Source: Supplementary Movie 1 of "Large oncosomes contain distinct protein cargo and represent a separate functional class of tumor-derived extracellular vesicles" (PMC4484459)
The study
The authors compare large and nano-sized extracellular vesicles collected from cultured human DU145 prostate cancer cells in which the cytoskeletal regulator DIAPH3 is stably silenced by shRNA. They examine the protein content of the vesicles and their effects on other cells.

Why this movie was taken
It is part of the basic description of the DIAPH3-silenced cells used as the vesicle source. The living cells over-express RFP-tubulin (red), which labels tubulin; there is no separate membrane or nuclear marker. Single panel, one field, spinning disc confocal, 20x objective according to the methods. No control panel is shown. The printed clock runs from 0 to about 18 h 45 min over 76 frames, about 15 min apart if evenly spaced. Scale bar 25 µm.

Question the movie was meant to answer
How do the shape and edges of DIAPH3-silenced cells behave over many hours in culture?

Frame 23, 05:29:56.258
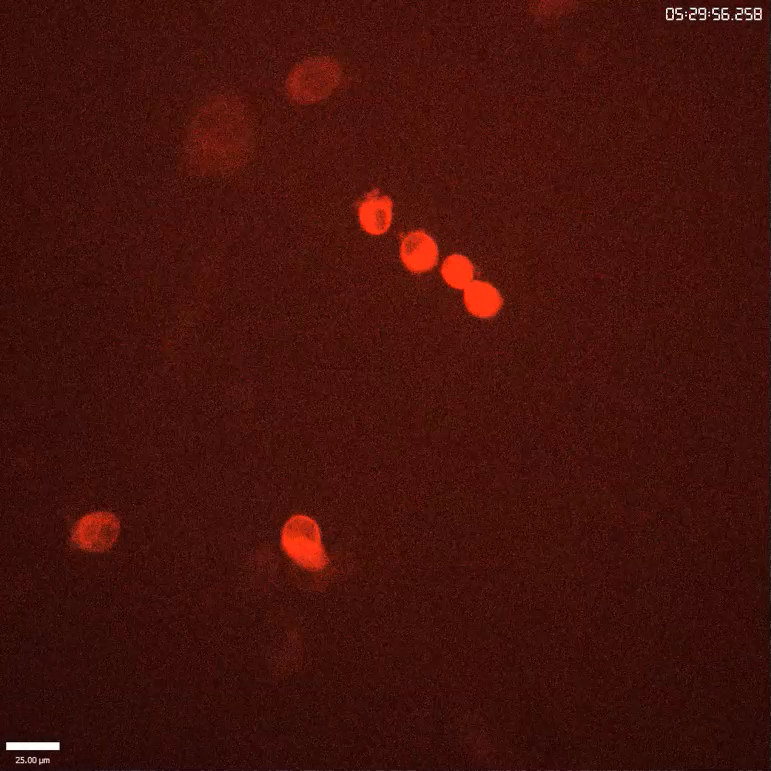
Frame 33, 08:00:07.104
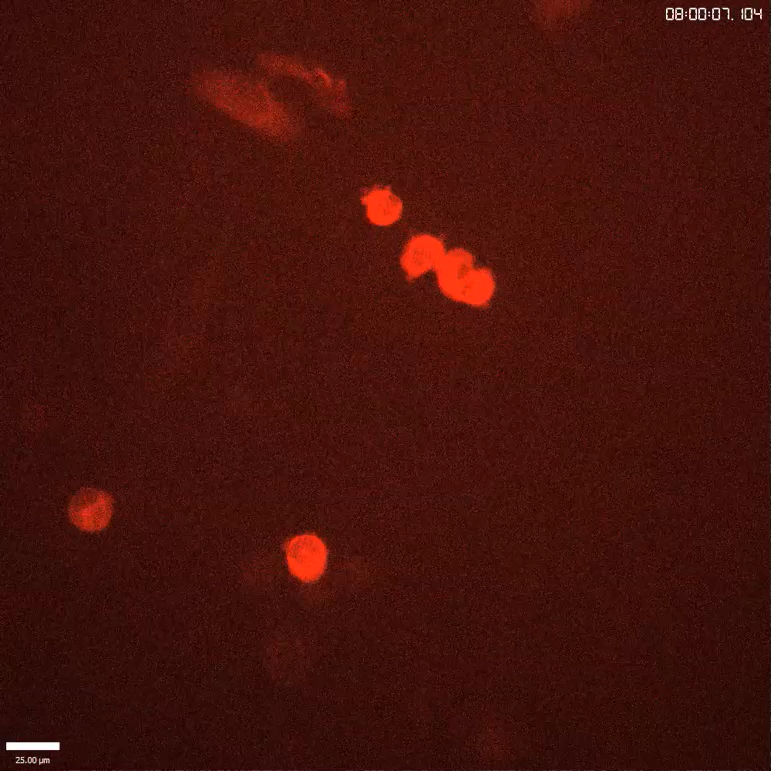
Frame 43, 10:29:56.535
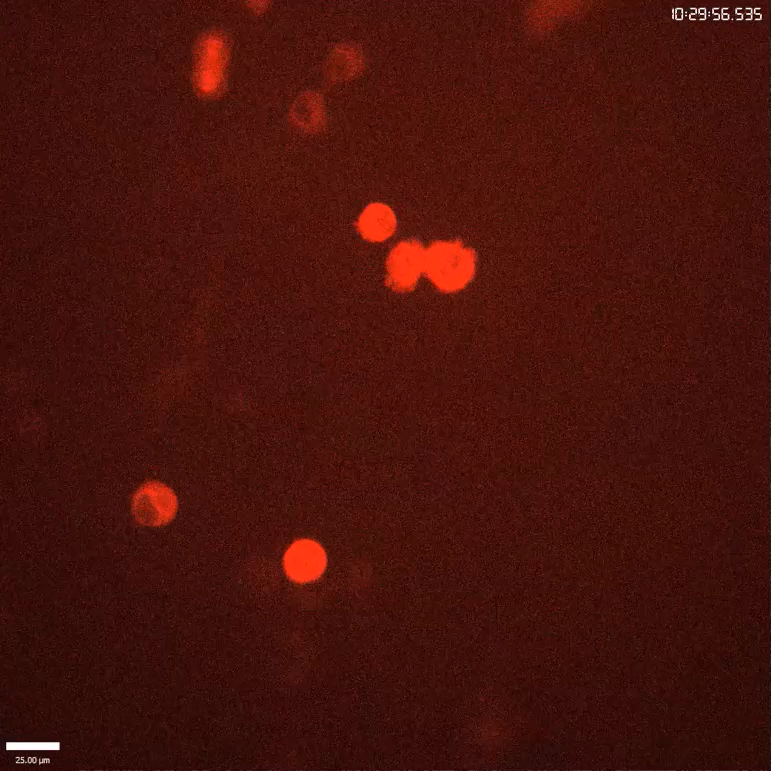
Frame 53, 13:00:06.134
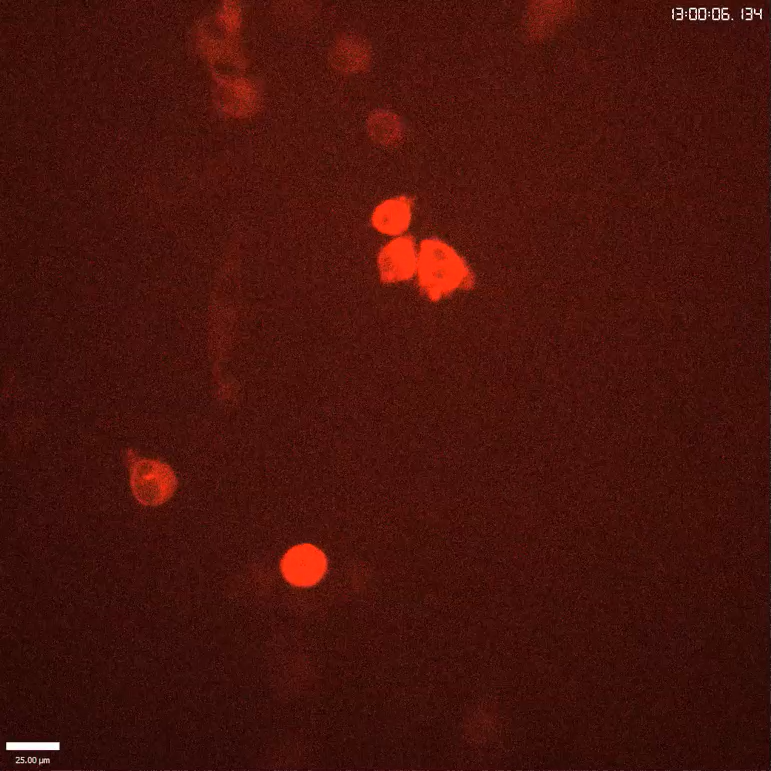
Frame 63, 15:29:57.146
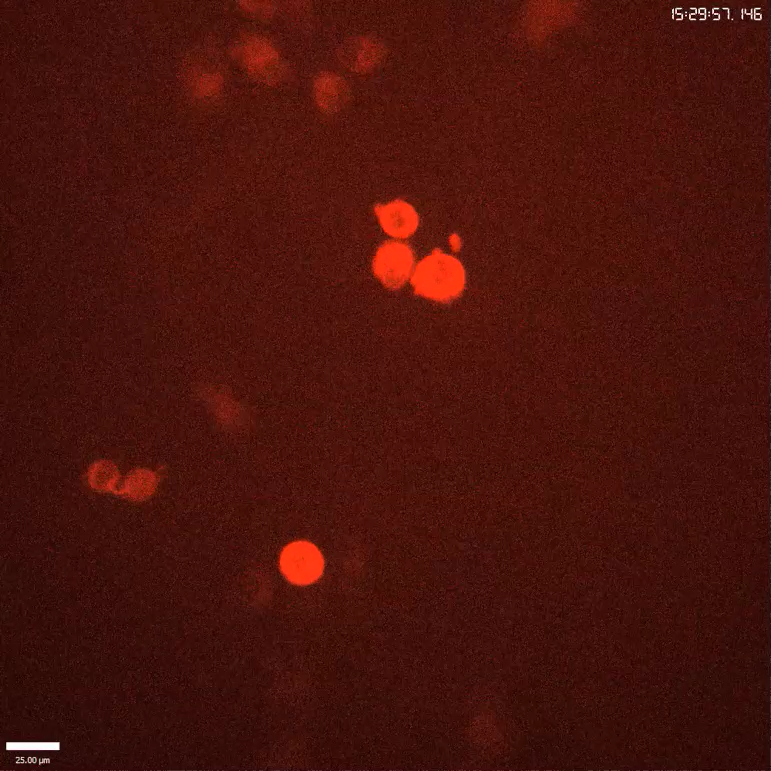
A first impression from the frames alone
Division reverses about 3 h after furrowing, once both daughters have interphase nuclei. Seen: two touching cells by frame 22, each with its own tubulin-poor area by frame 33, and one round outline from about frame 34-35 that lasts to the end. Its width (about 26 µm) is close to the mother's and two tubulin-poor spots recur (frames 46-56). Inference: the timing is the unusual part. A contractile ring that fails, the defect expected from formin loss, would usually regress soon after ingression. Regression hours later points to a failed or unstable intercellular bridge before abscission, or to re-fusion of sisters. This is one event, without a membrane marker.

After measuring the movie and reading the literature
Two joined sister cells become one body
In one of six divisions filmed, a DIAPH3-silenced prostate cancer cell pinched into two joined bodies that three hours later had become one round body, probably but not provably a single cell with two nuclei.

What would settle this was not filmed: no membrane or DNA marker, no z-stack, no control cells. The only substitute test, a search for an internal wall, was not clean. I therefore separate what is seen from what is inferred.

Seen, in 1 of 6 divisions: a round mother (about 22 um, frames 20-21) is two bodies joined by a waist at frame 22, clock 05:15. By frame 34, about 08:15, there is one convex outline, which lasts to the final frame, about 10.5 h. The two-body stage was not steady: the waist went from 7 um to 16 um at frame 27, back to 11-13 um, then disappeared. Of the other five divisions, three separated and two were unfinished.

Inferred: that this is one binucleate cell made by late regression of the furrow. For it: the lasting round outline, two dark spots 7-9 um apart near the centre, and sisters of the earlier division that keep a notch on contact. Against it: the signal is clipped to frame 68; the body's area is 20-38% above the rounded mother's and about the sum of two sisters; in the last eight frames the brightest line through the centre lies at 20-50 degrees in seven, and matches the rim in three. That could be cytoplasm between two nuclei or a wall between two cells. The waist measure also fails to discriminate, since a division that completed gave up to 10.8 um. A dim pair looked joined and then parted. I give late failure 65%, compacted sisters 28%, true re-fusion 6%.

The timing is ordinary. The first division here kept its bridge from frame 14 to 21. Hepatocytes regress 0.5-2.5 h after furrowing, the nearest known case; mammary cells with chromatin bridges become binucleate at 4.6-12 h. CLIC-deficient cells show late regression with excess blebbing, and DIAPH3 loss already gives multinucleate cells. With one event and no control, nothing here ties the merger to DIAPH3.

The passages and supplement read do not mention it. Figure 1B shows this same body releasing the arrowed large oncosome, the bleb appearing about 5.75 h after the merger. If the body is one failed-division cell, the paper's live example of vesicle release came from an unusual cell. That is a caution about one example, not evidence that failed division drives shedding.

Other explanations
1. Two complete sisters compacted or overlapping inside one outline (about 28%). FOR: area near the sum of the sisters; possible internal line at 20-50 degrees in 7 of 8 dim frames; outline looked merged at f26-27 and re-notched at f28-30; a dim out-of-focus pair looked joined at f46-52 and was separate by f55; clipping hides a seam to f68. AGAINST: 10.5 h without a notch, near-circular outline, spots near the centre, dark zone in the middle at f74-76.
2. Abscission completed, then true re-fusion (about 6%). Cannot be told apart from regression of a thin bridge here.
3. Display or decoding artefact (about 1%). Brightness changes only at f69, after the event.
CAUSES not testable here: DIAPH3 loss, chromatin bridge, lost midbody anchoring, light damage, RFP-tubulin load. Five other divisions under the same light and label did not merge within the movie, which also means DIAPH3 silencing alone did not make merger the rule in this field.

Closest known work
NEAREST: PMC11090133 (opened). Human hepatocyte organoids: full ingression, midbody, then membrane regression 0.5-2.5 h after furrowing, giving binucleate cells, seen with membrane and tubulin markers. Same sequence and nearly the same timing; different cells, not DIAPH3.
PMC3343085 (opened): mammary cells with chromatin bridges become binucleate 4.6-12 h after anaphase; later than here, DNA marked.
PMC6933522 (opened): CLIC1/CLIC4 double knockout, normal ingression and midbody, late regression with reunion of daughters, plus excess blebbing.
PMC11187180 (opened): DIAPH3 depletion in HeLa, 57.8% multinucleate against 4.8%; no regression timing in passages read.
PMC7696919 (opened): DIAPH3 loss causes failure in mouse FM3A cells at 39 C only.
PMC8102060 (opened): DIAPH3 knockdown in U2OS, 82% abnormal divisions against 4%.
PMC4503992 (opened): DIAPH3 silencing and microtubules; no failure passage found. PMC4718638, PMC13047055 (opened): chromatin bridges and regression or re-coalescence. PMC4910772 (opened): binucleation by nanotubes.
LEFT AS NEW: only that one DIAPH3-silenced DU145 pair seems to do this at about 3 h, and that it is the body in Figure 1B.

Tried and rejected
Seam search at f33-68: useless, core clipped. Seam search at f69-76: not clean and partly against my reading; I had first called it free of a consistent line, which was too strong. No positive control was run for it, and red maximum there is only 25-28 with blocky compression.
Waist widths as proof of an open bridge: dropped, because the completed first division gave overlapping values and the method is threshold-dependent. Widths of dim cells were noisy and not used.
Spot-distance script: failed or mixed cells in most frames.
Frame 44 was over-split by the watershed.
A second merger at upper left (f46-52): rejected, separate by f55.
Searches for DU145 or prostate links between large vesicles and failed division: nothing matching.
An earlier draft put the merger about five hours before vesicle release; the frames give about 5.75 h to the bleb (f57) and 7.25 h to its detachment (f63).

